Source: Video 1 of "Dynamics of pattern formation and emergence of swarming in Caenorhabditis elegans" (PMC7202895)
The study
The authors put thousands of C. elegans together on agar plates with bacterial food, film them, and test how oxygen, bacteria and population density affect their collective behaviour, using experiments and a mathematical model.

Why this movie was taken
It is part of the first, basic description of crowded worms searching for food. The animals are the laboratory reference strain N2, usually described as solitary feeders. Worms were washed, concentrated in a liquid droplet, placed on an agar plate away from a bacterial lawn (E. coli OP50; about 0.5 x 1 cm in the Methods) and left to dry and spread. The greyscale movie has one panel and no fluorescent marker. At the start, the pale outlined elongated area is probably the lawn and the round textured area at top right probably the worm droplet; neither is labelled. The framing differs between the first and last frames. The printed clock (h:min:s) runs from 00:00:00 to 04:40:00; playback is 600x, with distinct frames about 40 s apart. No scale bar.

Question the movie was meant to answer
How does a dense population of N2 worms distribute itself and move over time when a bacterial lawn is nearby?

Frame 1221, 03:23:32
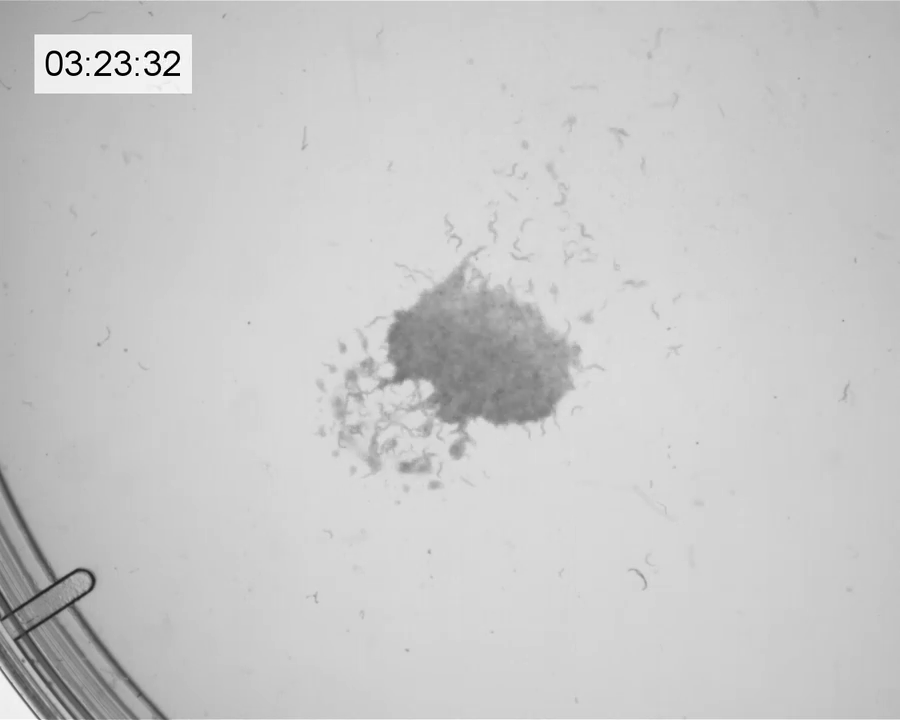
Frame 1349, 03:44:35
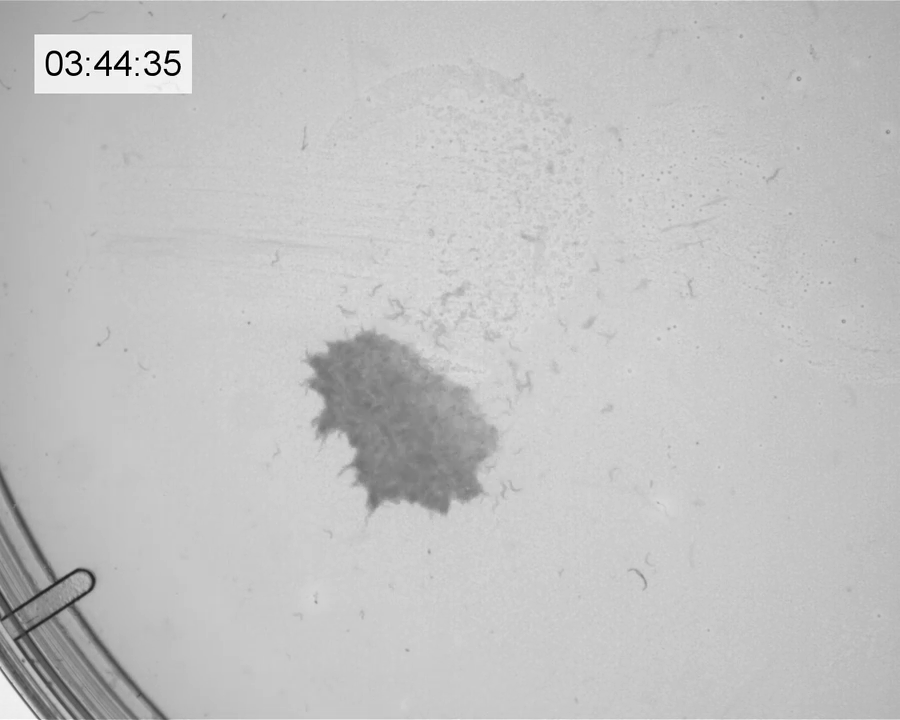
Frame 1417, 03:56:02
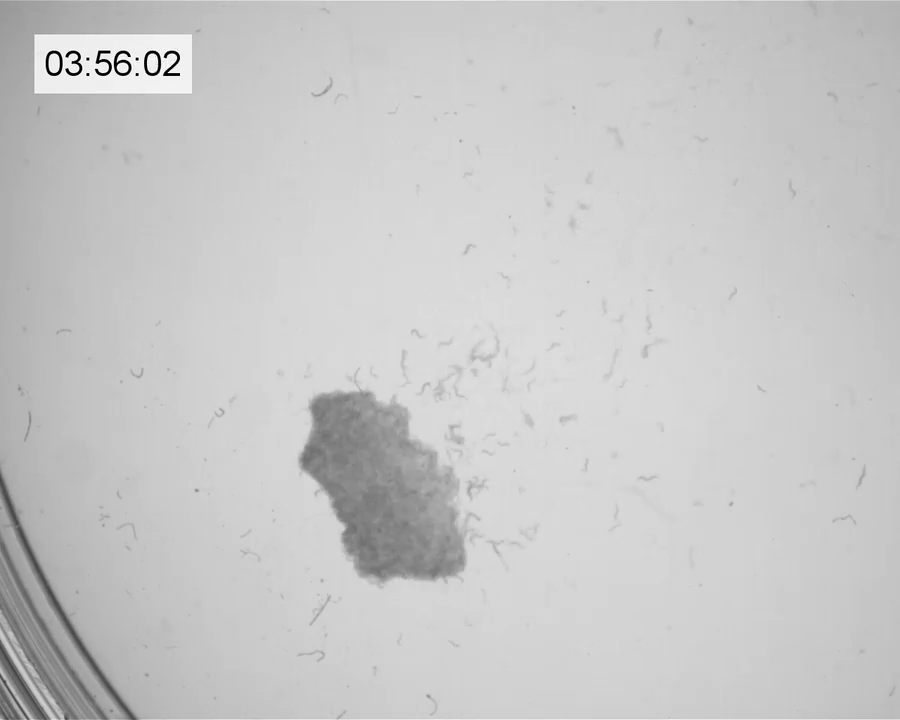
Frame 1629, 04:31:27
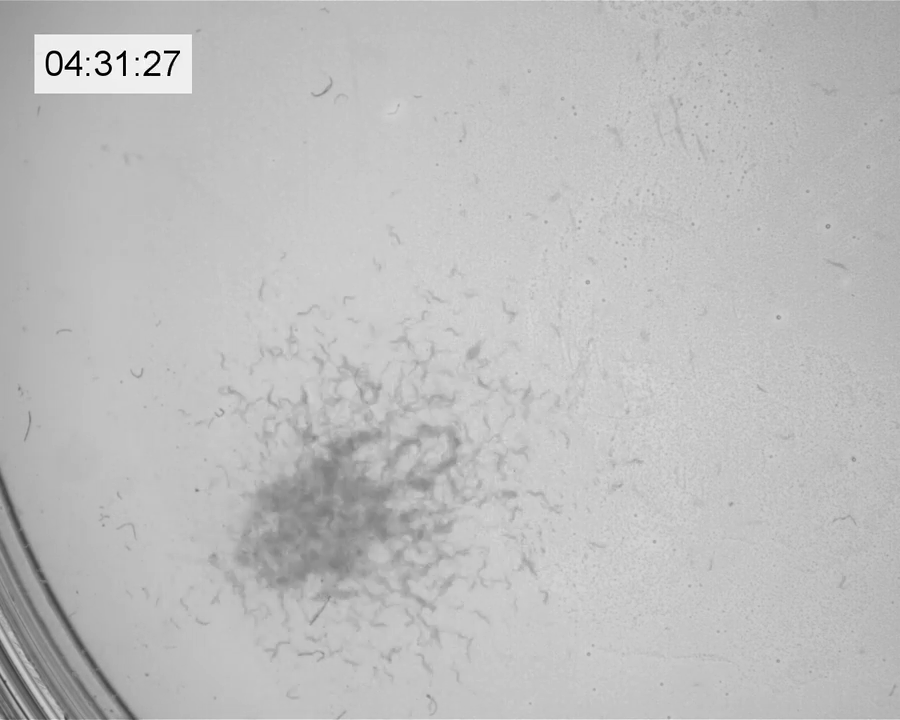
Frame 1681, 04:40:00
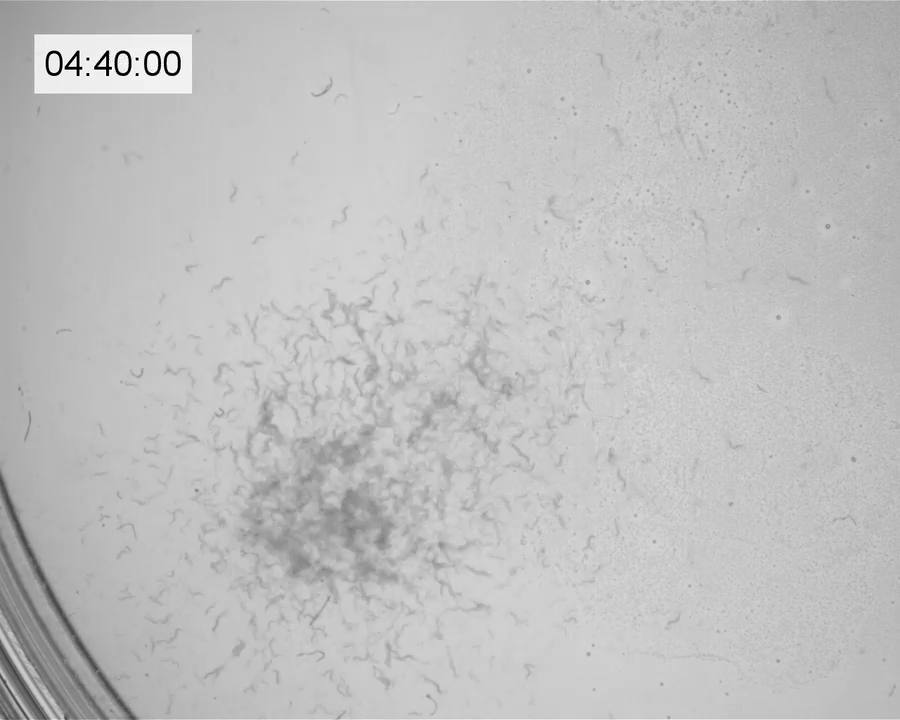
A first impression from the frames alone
The mass stays together and keeps travelling on agar that had no lawn. Seen: after the far-end worms are absorbed, the mass crosses the original border and stays compact for more than half an hour, with a dense leading side, before it loosens. Border capture alone cannot explain this, because no lawn was outlined there. Inference: worms may carry or pile up bacteria inside the group, making a moving food patch; mutual contact, low oxygen or a shared liquid film are alternatives. Bacteria are unlabelled here.

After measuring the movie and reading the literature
Worm swarm outlives its food lawn, then disperses
In one movie, a crowd of thousands of worms crosses the end of its bacterial lawn and travels on as one mass for roughly half an hour before breaking up; the paper already plots this, and why the mass holds together was not tested.

What could not be tested comes first. Video 1 has no bacterial label, and no opened movie shows labelled bacteria under a mass crossing a lawn border. Why this mass stays together is therefore inference.

What is seen: thousands of N2 worms gather at one end of a lawn, fuse, sweep along it and go past its far end, 1 of 1 event in one movie. The camera was re-framed twice, so I carried the frame-1 lawn outline through the shifts. That registration rests on the mass and on a lobe match that weakens to 0.45. At frame 1349, where the finding starts, about two thirds of the mass is still on the old lawn. About half is off at 03:53, 94% at 04:13 and all at 04:23. Moving the outline by 20 px changes the first two widely (0.33-0.71, 0.80-1.00) but leaves frames 1582-1600 at 0.97 or more. The mass stays compact (solidity 0.90-0.95) while losing 12% of its area, and loosens from about 04:24. So it was mostly off the lawn and intact for about half an hour, but certainly entirely off for only about three minutes.

The best clue to cause comes from the authors' GFP movies, one N2 and one npr-1. In 2 of 2, bacteria sit inside the mass beside bare-looking agar, the signal fades, and the mass opens afterwards. This fits the paper's account that concentrated bacteria lower oxygen and slow worms. Three results cut against a simple version. Both masses hold for about 5-10 min after GFP is nearly gone. The brightness ratio rises again at two low-texture points that I cannot explain. In Video 1 the dark front does not fade before break-up. Contact, shared fluid or respiration may hold the group at the end, and a faint film past the border is not excluded. I put carried bacteria as main cause at about 0.6.

The motion is not new. Figure 4-figure supplement 2 marks 'End of the lawn' near 200 min and plots nearly 60 more minutes: a fall, a rise, then collapse. My track has the same shape, although the pixel scales and the end-of-lawn time differ, so identity is probable and not shown. The text says only that the swarm finishes the lawn 'and then dissociates'. Ding et al. report clusters dispersing at complete food depletion; a 2026 preprint describes travelling waves on lawns.

The finding is real but shorter than claimed and already plotted. Left open: whether live bacteria are carried across the border.

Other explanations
1. Thin bacterial film beyond the visible border. For: 6-day-old plates; the paper invokes an edge layer for PA14. Against: frame-1 intensity is flat 0-30 px outside the outline (214-216), but unlabelled imaging would miss a monolayer. Not tested; about 0.15.
2. Cohesion by contact, shared fluid or worm respiration without bacteria. For: GFP masses outlive visible GFP by about 5-10 min in 2 of 2; a dark clump stays at the droplet site off the lawn to about 03:22. Against: that clump does not travel and its contents are unknown; the GFP masses open soon after GFP loss. About 0.18.
3. Camera moves or straddling of a mass larger than the lawn's end lobe. Straddling explains much of frames 1349-1441. It does not explain frames 1582-1600, which are >=0.97 outside under +/-20 px shifts. About 0.05 for the late interval.
4. Lid handling: condensation clears at 03:22:55 and 03:45:25; no abrupt change of the mass was seen then, and break-up starts over 30 min after the second. About 0.02.

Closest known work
PMC7202895 (source, opened): nearest. Post-lawn motion plotted, bacteria shown concentrated inside the swarm; off-lawn travel and carried food not discussed in the text read.
PMC6522220 (Ding 2019, opened by passages): npr-1 clusters move with local food depletion until 'complete food depletion, at which time the cluster disperses'; fewer worms, N2 did not swarm there, no off-lawn travel in passages read.
PMC13252393 (2026 preprint, opened by passages): about 20,000 N2 or DA609 form a travelling wave across a lawn; no continued travel past the lawn or carried bacteria in passages read.
PMC6379388 (abstract only, not opened): worm networks dependent on humidity, substrate and density. PMC4445038 (abstract only, not opened): starved L1 aggregation.
Left as new: only the border-registered timing in one movie and the untested idea of transport of live bacteria onto bare agar.

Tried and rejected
A loose darkness threshold failed in fogged frames (1117-1207, areas near 50,000 px); a stricter mask was used. Absolute micrometre speeds were not adopted because the movie has no scale bar and the two indirect scales disagree. Border crossing could not be measured in the GFP movies. The droplet clump was rejected as a no-lawn control (stationary, unknown content). The late rise in the GFP ratio was set aside where local texture rises with it, because bare agar shows through gaps; two earlier low-texture points remain unexplained. Three searches on bacteria carriage, lawn leaving or bacterial concentration by worms found no direct report.

